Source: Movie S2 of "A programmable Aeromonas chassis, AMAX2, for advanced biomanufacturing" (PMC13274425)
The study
The authors build AMAX2, an Aeromonas-derived bacterial strain with additional virulence-associated genes deleted, and test it as a host for protein production and for added modules, including a plasmid-borne type VI secretion system (T6SS) from Aeromonas dhakensis SSU.

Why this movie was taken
It is part of testing the T6SS plasmids in AMAX2. The cells carry pT6S-Tet, in which the T6SS is under an anhydrotetracycline-inducible promoter; a companion movie shows the version with the native constitutive promoter. Cells were induced with 100 ng/mL anhydrotetracycline for 30 min, then spotted on an LB-agarose pad and filmed at 37°C on a widefield inverted microscope (100× objective). Green is VipA-sfGFP, a fluorescent label on the T6SS sheath component VipA. Single panel, one channel; one image every 10 s for 5 min (31 frames). No clock or scale bar is visible in the frames shown; the related figure panel shows a 20 × 20 µm field, and this movie is probably similar.

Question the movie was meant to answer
How is VipA-sfGFP distributed in these cells, and does its distribution change over time?

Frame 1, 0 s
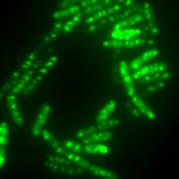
These rod-shaped Aeromonas-derived cells have been induced to build a type VI secretion system, a contractile injector anchored in the cell envelope. In T6SSs studied elsewhere, a membrane complex and baseplate start assembly, then VipA and VipB polymerise into a sheath around an Hcp tube, often reaching across the cell. The sheath contracts within milliseconds, driving the tube and its spike outward, and the ATPase ClpV dismantles the spent sheath so its subunits can be reused. VipA-sfGFP reports both free and assembled VipA, so this series asks whether the plasmid-made protein forms structures and whether they grow, shorten or dissolve over minutes.

After 30 min of anhydrotetracycline, many cells already hold VipA in several local assemblies over a diffuse, probably cytoplasmic, pool. Some assemblies are compact foci along the cell body or near the poles; others are bars lying across the cell's short axis, as in the row of bars in one cell at the right of the close-up, consistent with sheaths spanning the cell. VipA level varies widely between neighbours, probably reflecting uneven induction or plasmid copy number. A few cells carry large, intensely bright masses, often at one end, which could be crowded sheaths or overproduced, aggregated VipA. One frame cannot separate extended sheaths, contracted sheaths and inert clusters, or show firing.

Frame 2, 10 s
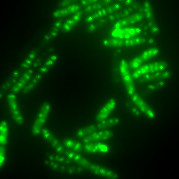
Most VipA assemblies stay in place over these 10 s, so the majority of the VipA seen at the start is held in structures that outlast one frame interval rather than in transient clusters. The row of transverse bars keeps its number, spacing and length, and the large bright masses keep their outlines. In *Vibrio cholerae*, a sheath builds in roughly 20 to 30 s and can stay extended before firing, so the stable bars could be fully built sheaths waiting to contract, though sheaths that cannot fire would look the same.

A few weaker assemblies do look different. In a dim cell below the barred one, VipA is drawn into a tighter streak, and a mid-body focus in a cell at the far left has lost its sharp peak. These could be sheath turnover or assemblies tilting through the focal plane; one interval cannot decide. No clear contraction or complete disassembly is visible.

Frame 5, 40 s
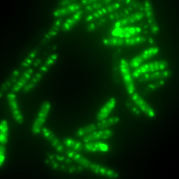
VipA is now being rearranged in a minority of cells while most assemblies hold. The barred cell keeps its transverse bars at full length through 40 s, longer than the 20 to 30 s in which a *V. cholerae* sheath assembles [PMC4632598]. These bars are therefore unlikely to be caught mid-growth; they could be finished sheaths waiting to fire, or sheaths unable to. The large bright masses also keep their outlines, but they exceed the recorded brightness range, so slow exchange of VipA inside them would not show.

The clearer changes come in bright and dim cells alike. In a bright, crowded long cell near the top, an extra transverse bar appears in the row by 20 to 40 s, as expected of a new sheath. In the far-left cell, the mid-body focus has now lost about a third of its contrast since the start, so its earlier fading is a lasting loss and probably sheath disassembly. An isolated weak assembly between the cell with the bright mass and the barred group turns from round to elongated and stays that way. The field as a whole stays about equally sharp, so these are local events, though single sheaths tilting or changing depth could still contribute. No sheath clearly goes through a full extend, contract and dissolve cycle.

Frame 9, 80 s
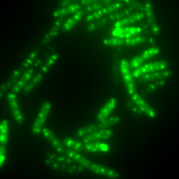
A small part of the VipA pool keeps reorganising while most assemblies hold. In the diagonal cell at the lower end of the two-cell chain, VipA gathers into a more distinct focus along one flank by 60 s, and the focus is still there at 80 s; a second, mid-body focus begins to gain VipA by 80 s. In the cell above it, a broad streak near the shared end resolves into two foci by 70 to 80 s. New sheath assembly, or breakup of a longer sheath into shorter pieces, could explain these changes.

In the barred cell, one transverse bar gains VipA between 40 and 60 s and becomes about a tenth shorter, while the next bar keeps its length. The large bright masses persist. Bars that last 80 s need not be defective: in *V. cholerae* carrying plasmid-made wild-type VipA-GFP, only about half of sheaths contracted within 5 min [PMC5797969], and in T6SSs with a long TssA, a form *Aeromonas hydrophila* has, the far end of the extended sheath is usually anchored by TagA and can be held for minutes [PMC7896307]. Stalled sheaths made from excess VipA would look the same. The isolated weak assembly remains elongated, so its earlier change was not brief flicker. No complete firing cycle is visible.

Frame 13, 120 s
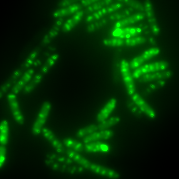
VipA continues to redistribute within individual cells, with no sign that the whole population is switching state. In a dim cell of the crowded upper group, a lump near one end has been fading since about 60 s and is down to less than half its starting contrast by 120 s. It splits into short transverse bars from 90 to 100 s, and another bar appears further along the cell at 110 to 120 s. Subunits released from the lump may be feeding new sheaths, or sheaths already there may have turned into view. In the dim cell beside the barred one, a focus fades while the signal spreads into several weaker spots, as expected if a sheath is dissolving and its VipA is reused, although no contraction precedes it.

Some changes are quicker. In a dim rod of the upper-left group, weak neighbouring foci are replaced by one brighter short bar within the single interval from 80 to 90 s, and in the upper cell of the two-cell chain VipA abruptly gathers near the free end at 110 s. Rapid condensation is what a contracting sheath would produce, but a sheath turning into view could do the same. The isolated weak assembly loses almost a third of its contrast over this interval, so it now looks as if it is coming apart rather than only tilting. The barred cell and the large masses persist, so a long-lived VipA population remains alongside this turnover. Firing followed by rapid disassembly could still be missed at 10 s intervals.

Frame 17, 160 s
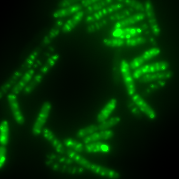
Most assembled VipA stays put, but the transverse bar that had been gaining VipA in the barred cell now condenses into a compact spot. Its largest step falls between 140 and 150 s; by 160 s it is about a third shorter than at the start and clearly brighter, while the neighbouring bar in the same cell keeps its length. A contracted sheath would be shorter, wider and denser, and *V. cholerae* sheaths shorten to about half on firing, but in less than 5 ms [PMC4632598]. Here the shortening is spread over several frames and the spot gains VipA, so a bar slowly tilting toward the viewing axis, or VipA being added at one site, fits better than a single contraction. The unchanged neighbour argues against a change of focus across the cell.

The short bars that appeared by 120 s in the dim cell of the crowded upper group persist, which makes a momentary focus flicker less likely. In the two-cell chain, VipA near the free end of the upper cell keeps gathering and the diagonal cell's mid-body focus strengthens, while that cell's polar focus weakens, so gains and losses occur side by side in one cell. The isolated weak assembly stays faint. The large bright masses do not visibly shed VipA, though their clipped signal would hide slow loss.

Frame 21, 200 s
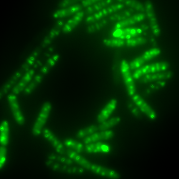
VipA keeps redistributing over these 40 s, most clearly in the bright long cell of the crowded upper group. There, separate transverse bars draw together into one nearly continuous streak along the cell's long axis, while the focus at that end of the cell stays weaker than at the start. Bars could be reorienting along the cell or joined by newly added VipA; either way the cell's total VipA stays level, so this is rearrangement rather than synthesis. In a rod of the upper-left group, a focus moves along the cell until it sits against its neighbour by 170 s.

The barred cell keeps its other bar at full length, and the compact spot neither dissolves nor spreads back into a bar. In *V. cholerae*, ClpV takes tens of seconds to take apart a contracted sheath [PMC4632598], so about 50 s of survival with continuing VipA gain weakens firing as the cause. In the two-cell chain, the separate signals near the upper cell's free end merge toward one broad mass, and the diagonal cell's mid-body focus is now more than half as strong again as at the start. Its polar focus recovers to its early strength after dimming around 150 to 170 s, so that rise is a return and not new accumulation. The short bars in the dim upper cell and the large bright masses hold.

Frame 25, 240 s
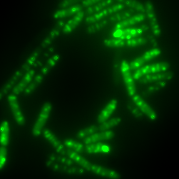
VipA stays in place in many cells, and the compact spot in the barred cell looks less and less like the remnant of a firing event. It has lasted about 90 s, and it is still becoming slightly shorter and brighter, whereas ClpV takes a contracted *V. cholerae* sheath apart over tens of seconds [PMC4632598]. Slow recycling remains possible, but added VipA or a sheath turning toward the viewing axis fits better. The neighbouring bar has kept its length for four minutes. Extended sheaths have been reported to last up to 220 s in *V. cholerae* and longer than 10 min in some other T6SSs [PMC7896307], so it could still be a loaded sheath.

VipA is being lost elsewhere. In the long cell of the crowded upper group, the end focus falls to about half its 200 s contrast, while the nearby streak along the cell persists. The isolated weak assembly, fading since about 70 s, is now almost gone, with two faint spots left near its place. Its slow decline fits disassembly better than firing, though drift out of the focal plane is possible. In a very dim cell beside the upper cell of the two-cell chain, a faint VipA focus appears abruptly at 230 s and is still there at 240 s, possibly a small new assembly. The large bright masses persist; the diagonal cell's polar focus remains but weakens.

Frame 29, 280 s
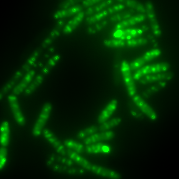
The upper cell of the two-cell chain now shows the fastest local change of VipA. Its mid-body focus, already bright in earlier frames, dims slightly until 260 s. Between 260 and 270 s it is replaced by a tighter, about a third brighter focus displaced by roughly 0.3 µm toward one side of the cell (taking the field as 20 µm wide). The total VipA around it barely changes, so the protein has condensed rather than accumulated. That is what a sheath contracting toward its anchor would do within one interval, but the earlier focus was not a clear cell-spanning bar, and a sheath swinging into a new orientation fits as well. The new focus has not begun to dissolve by 280 s.

In the dim cell beside the diagonal cell, two weak neighbouring assemblies give way to one main focus by 260 s, which persists to 280 s as the rest of that cell dims. This supports real local reassembly from a small VipA pool. The faint focus that appeared beside the upper chain cell weakens again, so it was short-lived or shallow. In the dim cell of the crowded upper group, the end of the row of short bars becomes irregular by 280 s while a middle bar persists; some may have been dismantled or tilted. The barred cell's compact spot shortens a little further, and the large bright masses hold.

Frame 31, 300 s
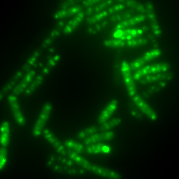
VipA ends the five minutes mostly held in long-lived assemblies, but many have been locally rearranged. The mid-body focus in the upper cell of the two-cell chain keeps its compact shape and new position through 300 s, so its abrupt shift was not a momentary flicker. No dissolution follows within 30 s to mark it as a fired sheath, although ClpV recycling can take longer than that. In the barred cell, the compact spot is now about half as long as the bar it came from, while the neighbouring bar is still close to its original length. In the isolated rod at the lower left, the mid-body focus is no stronger than at the start and is not new; the clearer gain is at the rod's lower end.

The long cell of the crowded upper group still holds its streak along the cell, with little left of its end focus. The large masses remain intact. Inducible expression therefore gives abundant, uneven VipA assemblies whose arrangement drifts over minutes. This movie shows no complete extend, contract and dissolve cycle; 10 s sampling leaves rare or fast firing possible.

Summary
VipA polymerises with VipB into a sheath around the Hcp tube. Contraction drives the tube out, and in other T6SSs ClpV then dismantles the sheath. After 30 min of induction, cells at 0 s already hold VipA as foci, bars across the cell and, in a few, intense masses, over a diffuse pool. Much of this assembled VipA persists to 300 s, but its arrangement drifts steadily. In the barred cell one bar gains VipA from 40 to 60 s, condenses most clearly around 140-150 s and ends at about half its length, while the next bar stays nearly full length; that is far too slow for one contraction. In the crowded upper group, a lump fades from about 60 s as short bars appear by 120 s, and the bars of a bright long cell join into a streak along its axis after 160 s. An isolated weak assembly fades almost completely by 240 s. The fastest event is in the upper cell of the two-cell chain: a mid-body focus bright since 0 s shifts and condenses between 260 and 270 s.

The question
The movie answers this partly. The distribution is clear: VipA-sfGFP is non-uniform within cells, forming multiple foci and bars plus diffuse signal, and its amount varies widely between neighbours (0 s, and still at 300 s). It also changes over time, but locally and mostly over tens of seconds to minutes, in bright as well as dim cells. Overall signal falls about 17%, probably from bleaching, but that cannot make some assemblies grow while neighbours shrink. Overall sharpness stays nearly constant, so focus drift across the field is not the main cause, though single sheaths may tilt or change depth. The 260-270 s condensation is a candidate contraction, without a clear extended bar before it or dissolution after it. Dynamic VipA is supported, but firing and secretion are not shown.

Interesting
1. Several cells hold VipA in roughly regular rows of transverse bars. Spacing could reflect limited anchoring sites, the nucleoid or simple crowding. I am confident of the rows, not the cause. Imaging VipA with a labelled baseplate or membrane-complex protein and a DNA stain would test this.

2. Some bars outlast four minutes while others rearrange. This need not mean faulty sheaths: about half of plasmid-complemented wild-type *V. cholerae* sheaths contracted within 5 min [PMC5797969], and some T6SSs hold extended sheaths longer than 10 min [PMC7896307]. The companion movie with the native promoter shows similarly slow change, so inducible expression alone is an unlikely cause. My confidence in persistence is high, in its cause low. Tracking ClpV and imaging every second or faster in three dimensions would separate loaded from stalled sheaths.

3. A few cells keep an intense mass, often near one end. Its apparent compaction by 300 s is mostly bleaching of a clipped signal. It could be aggregated VipA; *V. cholerae* baseplate mutants form polar VipA foci resembling inclusion bodies [PMC7545191]. Similar masses occur in the companion movie. Persistence is certain; aggregation is probable. FRAP would measure exchange, electron cryotomography would distinguish sheaths from aggregate, and a *vipB* deletion would test whether the mass needs sheath formation.

